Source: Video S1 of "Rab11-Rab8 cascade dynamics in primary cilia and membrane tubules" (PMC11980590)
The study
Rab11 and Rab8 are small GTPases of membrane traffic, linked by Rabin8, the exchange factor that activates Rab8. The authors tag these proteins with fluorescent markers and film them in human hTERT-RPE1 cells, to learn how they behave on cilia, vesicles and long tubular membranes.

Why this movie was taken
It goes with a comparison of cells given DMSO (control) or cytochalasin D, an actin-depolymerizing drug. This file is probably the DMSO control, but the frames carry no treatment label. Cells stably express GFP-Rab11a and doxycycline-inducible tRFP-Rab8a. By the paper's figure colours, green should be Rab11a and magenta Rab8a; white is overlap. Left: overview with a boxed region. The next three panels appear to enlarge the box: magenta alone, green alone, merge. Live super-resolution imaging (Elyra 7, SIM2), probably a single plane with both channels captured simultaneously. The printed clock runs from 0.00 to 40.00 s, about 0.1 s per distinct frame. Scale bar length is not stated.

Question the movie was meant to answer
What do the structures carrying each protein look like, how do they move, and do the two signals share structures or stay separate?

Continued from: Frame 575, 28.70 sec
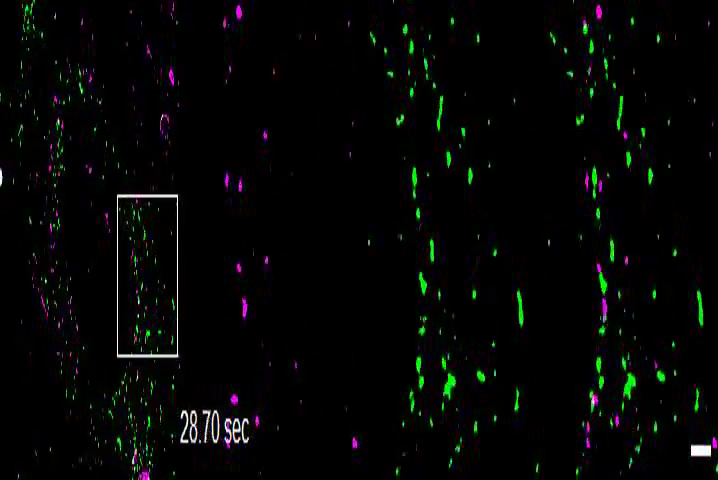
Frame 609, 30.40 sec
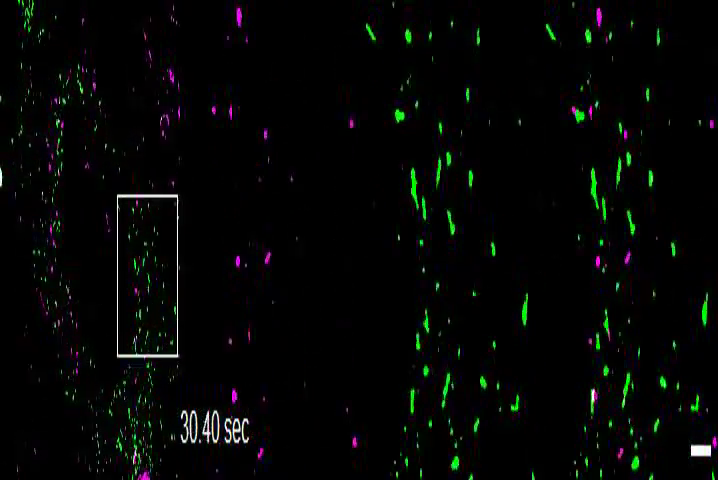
Rab8a and Rab11a are making and breaking contact again, this time mostly because the Rab11a membrane moves away. The Rab8a tubule that left its old partner overlaps the Rab11a body above it at 29.0–29.2 s. That body lengthens and slides down the row, leaving the waiting Rab8a spot almost where it was. Its own Rab8a slips to the lower edge by 29.6 s and fades by 29.8 s. Separation, loss of focus or Rab8 release could each explain this; Rab11a persists, so wholesale conversion does not fit.

Higher up, one of the two Rab8a spots flanking the larger vesicle climbs the row steadily, as motors would drive it, and by 30.4 s touches a compact Rab11a body that has gathered there. The abandoned vesicle stretches into a tubule.

Lower down, another pair overlaps in part throughout, while beside it the large Rab11a body splits by 29.2 s, fragments, and realigns as a slanted tubule by 30.4 s without obvious Rab8a. Rab11a remodelling therefore does not seem to need visible Rab8a.

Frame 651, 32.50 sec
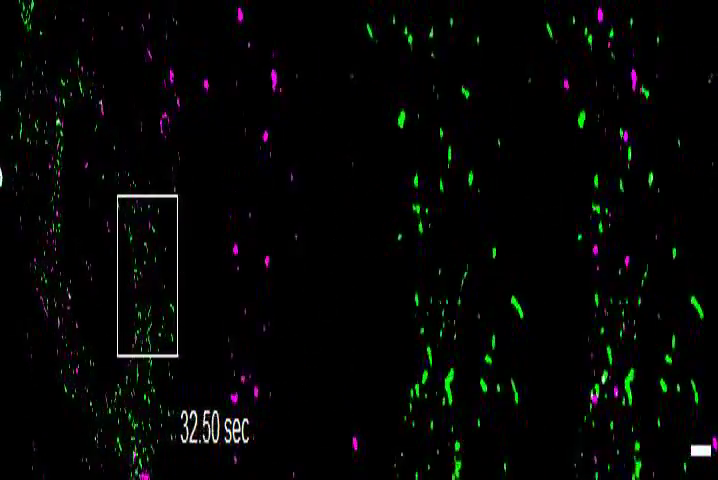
Rab8a and Rab11a briefly travel together here. A Rab8a carrier enters the upper row by 31.4 s, overlaps the upper end of a Rab11a tubule at 31.8 s, and shifts down the row with it until about 32.4 s. By 32.5 s short Rab11a pieces remain with little Rab8a. Co-transport on a docked or shared membrane, ending in fission or loss of focus, would fit.

A second Rab11a tubule runs down the row from 30.8 to 31.4 s, probably on motors, overlapping a thin Rab8a strand only around 31.1 s.

The lower pair overlaps most at 31.1–31.4 s, then Rab8a remains in place with little Rab11a. Another Rab8a carrier climbs toward it and stops by 31.8 s beside a Rab11a tubule, which branches by 32.2 s without taking on visible Rab8a. Higher up, the Rab8a spot touching the compact Rab11a body leaves it behind.

Beside the row, an isolated Rab11a tubule folds at 31.8 s and reopens tilted the other way, as if held at one point while its ends are pulled.

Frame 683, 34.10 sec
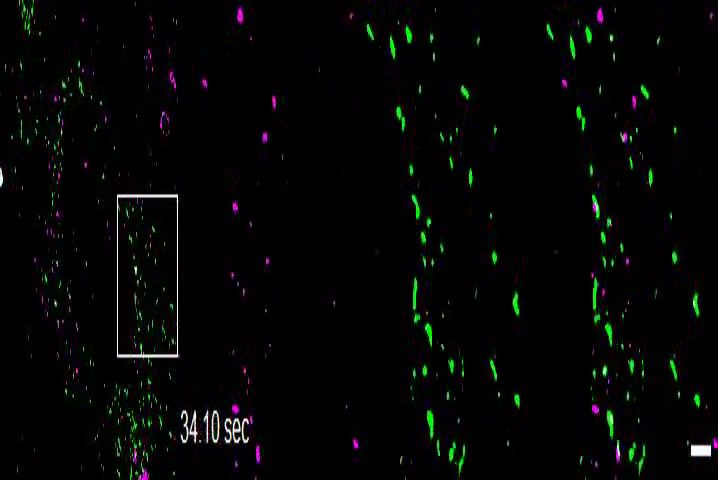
Rab8a carriers appear to combine before travelling to a Rab11a membrane. The carrier that has just parted from the breaking Rab11a tubule probably runs on ahead of its pieces, comes close to the Rab8a spot waiting in the middle of the row by 32.8 s, and a single short rod spans both positions at 33.0 s, so fusion or close alignment is likely. The rod compacts by 33.3 s, then climbs steadily, as on motors, leaving the waiting place empty. It touches the lower end of a Rab11a tubule at 33.8 s and overlaps its side at 34.1 s. That tubule, unfolded from an arch, hardly moves, so Rab8a makes the approach here; docking or passing alongside are both possible.

Lower down, a long Rab11a tubule touches a Rab8a spot with its foot at 33.3 s. It then probably climbs the row, fastest before 33.6 s, while Rab8a remains near its old site. Again the contact releases without visible conversion.

Nearby, the large Rab11a body stretches and separates by 32.8 s. Its upper piece climbs without Rab8a and slows after 33.3 s, consistent with fission under motor pull followed by tethering.

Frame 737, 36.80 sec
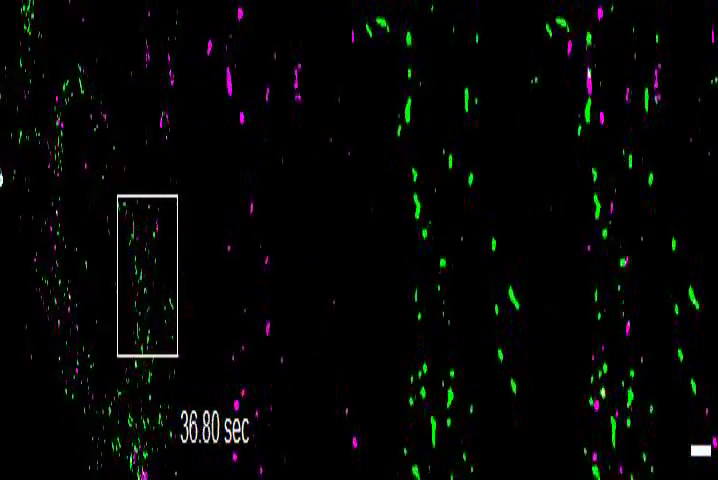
The Rab8a carrier approaching the unfolded Rab11a tubule proves to be passing by, which settles the earlier choice against stable docking. It overlaps the tubule's upper end at 34.6 s, leaves its tip by 35.0 s, then climbs faster through 36.8 s. The Rab11a tubule barely moves, so weak tethering or drag during contact, followed by release to motor transport, would fit.

Lower down, Rab8a caps another Rab11a tubule until 35.0 s. The tubule shortens and looks divided by 35.4 s, leaving a small Rab8a spot behind, but Rab8a's role in any fission is unproven. A second Rab11a tubule climbs behind it without obvious Rab8a and gives way to small pieces by 36.4 s. The lowest Rab8a spot stays put, overlapping a Rab11a fragment briefly at 35.9 s.

At the top, one Rab8a carrier climbs slowly, while another, seen by 36.4 s, probably runs down and stretches. By 36.8 s it overlaps a small Rab11a piece and abuts a Rab11a tubule end-on. This again suggests two-way traffic with local contact rather than conversion.

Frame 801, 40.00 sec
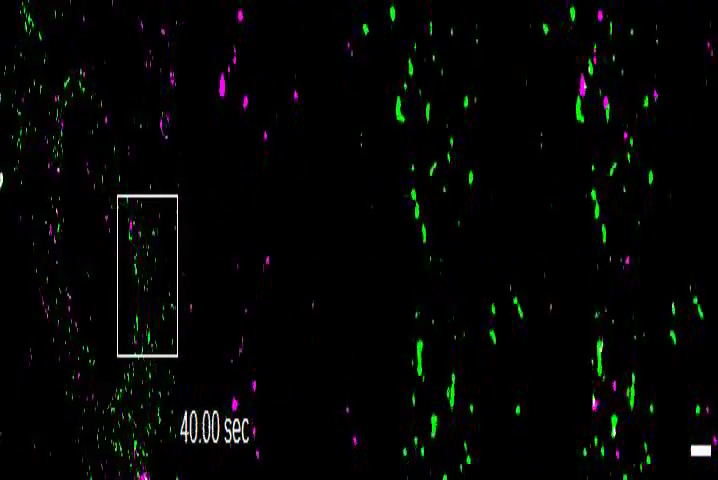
Rab8a and Rab11a keep making partial contacts while each membrane reshapes independently. High in the row, a Rab8a carrier just below a large Rab11a body at 38.4 s is at its flank by 39.0 s and at its upper end by 40.0 s. The Rab11a body barely moves, so this could be docking or slow passage. On the next path, a Rab8a tubule lengthens by 39.0 s and is in pieces by 39.4 s without obvious Rab11a, so Rab8a membrane probably divides on its own too.

Lower down, one Rab8a spot stays beside a small Rab11a piece that dwindles until Rab8a is almost alone at 40.0 s; departure or local Rab11a loss could explain this. Another overlaps a Rab11a piece, then climbs away after 39.0 s.

The isolated Rab11a tubule parts into two or three pieces by 38.9 s. They stay strung along its old line, and two nearly rejoin by 40.0 s. A thin neck too dim to see or too tilted to stay in focus could look like this, so some apparent fission in the row may not be complete. Over 40 s, brief contact predominates, without clear wholesale conversion; actin's role needs the treated cells.

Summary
In other work, Rab11a marks recycling endosomes and Rabin8, bound to Rab11 membranes, activates Rab8 (PMC3555711). Here the two Rabs mostly occupy separate membranes that share paths, probably microtubules, and meet more often than chance. Rab11a membrane remodels in under a second: pieces align into a long tubule by 18.0 s, which is in shorter pieces by 18.6 s. Fusion, motor pulling and fission could do this, though dim necks or focus changes may mimic some breaks. Rab8a forms compact spots and some tubules, which run at roughly one scale-bar length per second, pause beside Rab11a for up to many seconds, and leave; one halts and turns back at 26.6–27.5 s. Contacts that looked lasting proved reversible: a Rab8a spot rode a Rab11a tubule's tip from about 5 to 9.8 s, a Rab11a rod lost its Rab8a by about 15.0 s, and a pair of over 6 s had largely parted by 28.7 s. The fullest overlap lasted from about 11.6 to 18.0 s, with partial separation around 14 s, then Rab8a vanished while Rab11a stayed. Brief co-movement also occurred at 31.8–32.4 s. Traffic ran both ways, and no Rab11a membrane clearly converted to Rab8a.

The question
The movie answers it partly. Appearance is fairly clear: Rab11a marks vesicles and changing tubules, while Rab8a marks fewer, mostly compact spots (0.00, 18.00 and 40.00 s); the panels look squeezed sideways about 2.5-fold, so short rods may be round vesicles. Movement is clear for the larger carriers: both Rabs make directed runs and pauses in either direction, although many small vesicles cannot be followed. Most structures stay separate, but not at random: about 17% of Rab8a objects are at least half covered by Rab11a, against 3–7% when one channel is slid along the row. Overlap is usually partial, at an end or edge (9.30, 18.00 and 28.70 s), and usually ends with the membranes apart. Shared membrane remains possible in the longer overlaps and the co-movement, but a probable single plane cannot separate it from docking. Another movie of the study, without a treatment label, shows long Rab8a tubules with Rab11a along them, so this imaging can register extended overlap; none is seen in the boxed region here. Without treatment labels, actin's role is untested.

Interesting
1. Rab8a waits at fixed sites. One spot, followed from about 15.6 to 33.3 s, drifted by only about a fifth of a bar length before 30 s. It met successive Rab11a membranes and Rab8a carriers, gave off a piece at 27.7 s, and left after joining an arriving carrier. A second spot held almost the same place from about 9 to 35 s. I am confident of the waiting, unsure whether a tether or a track crossing causes it. Imaging microtubules and tethers such as exocyst, then depleting the tether, would test it.

2. Rab11a tubules form and break mostly without visible Rab8a (18.0–18.6 and 28.7–30.4 s), so remodelling may not need Rab8a. I am moderately sure of the pattern, but endogenous Rab8 or dim tRFP could be missed. Rab8a/b knockout with fast volumetric imaging would test this.

3. A Rab8a ring outside the boxed region persists from 0.00 to 40.00 s, dimming to about half, while nearby carriers turn over. It could be a macropinosome or an overexpression vacuole. I am confident it persists, unsure what it is. Fluid-phase dextran uptake and endogenously tagged Rab8a would help decide.

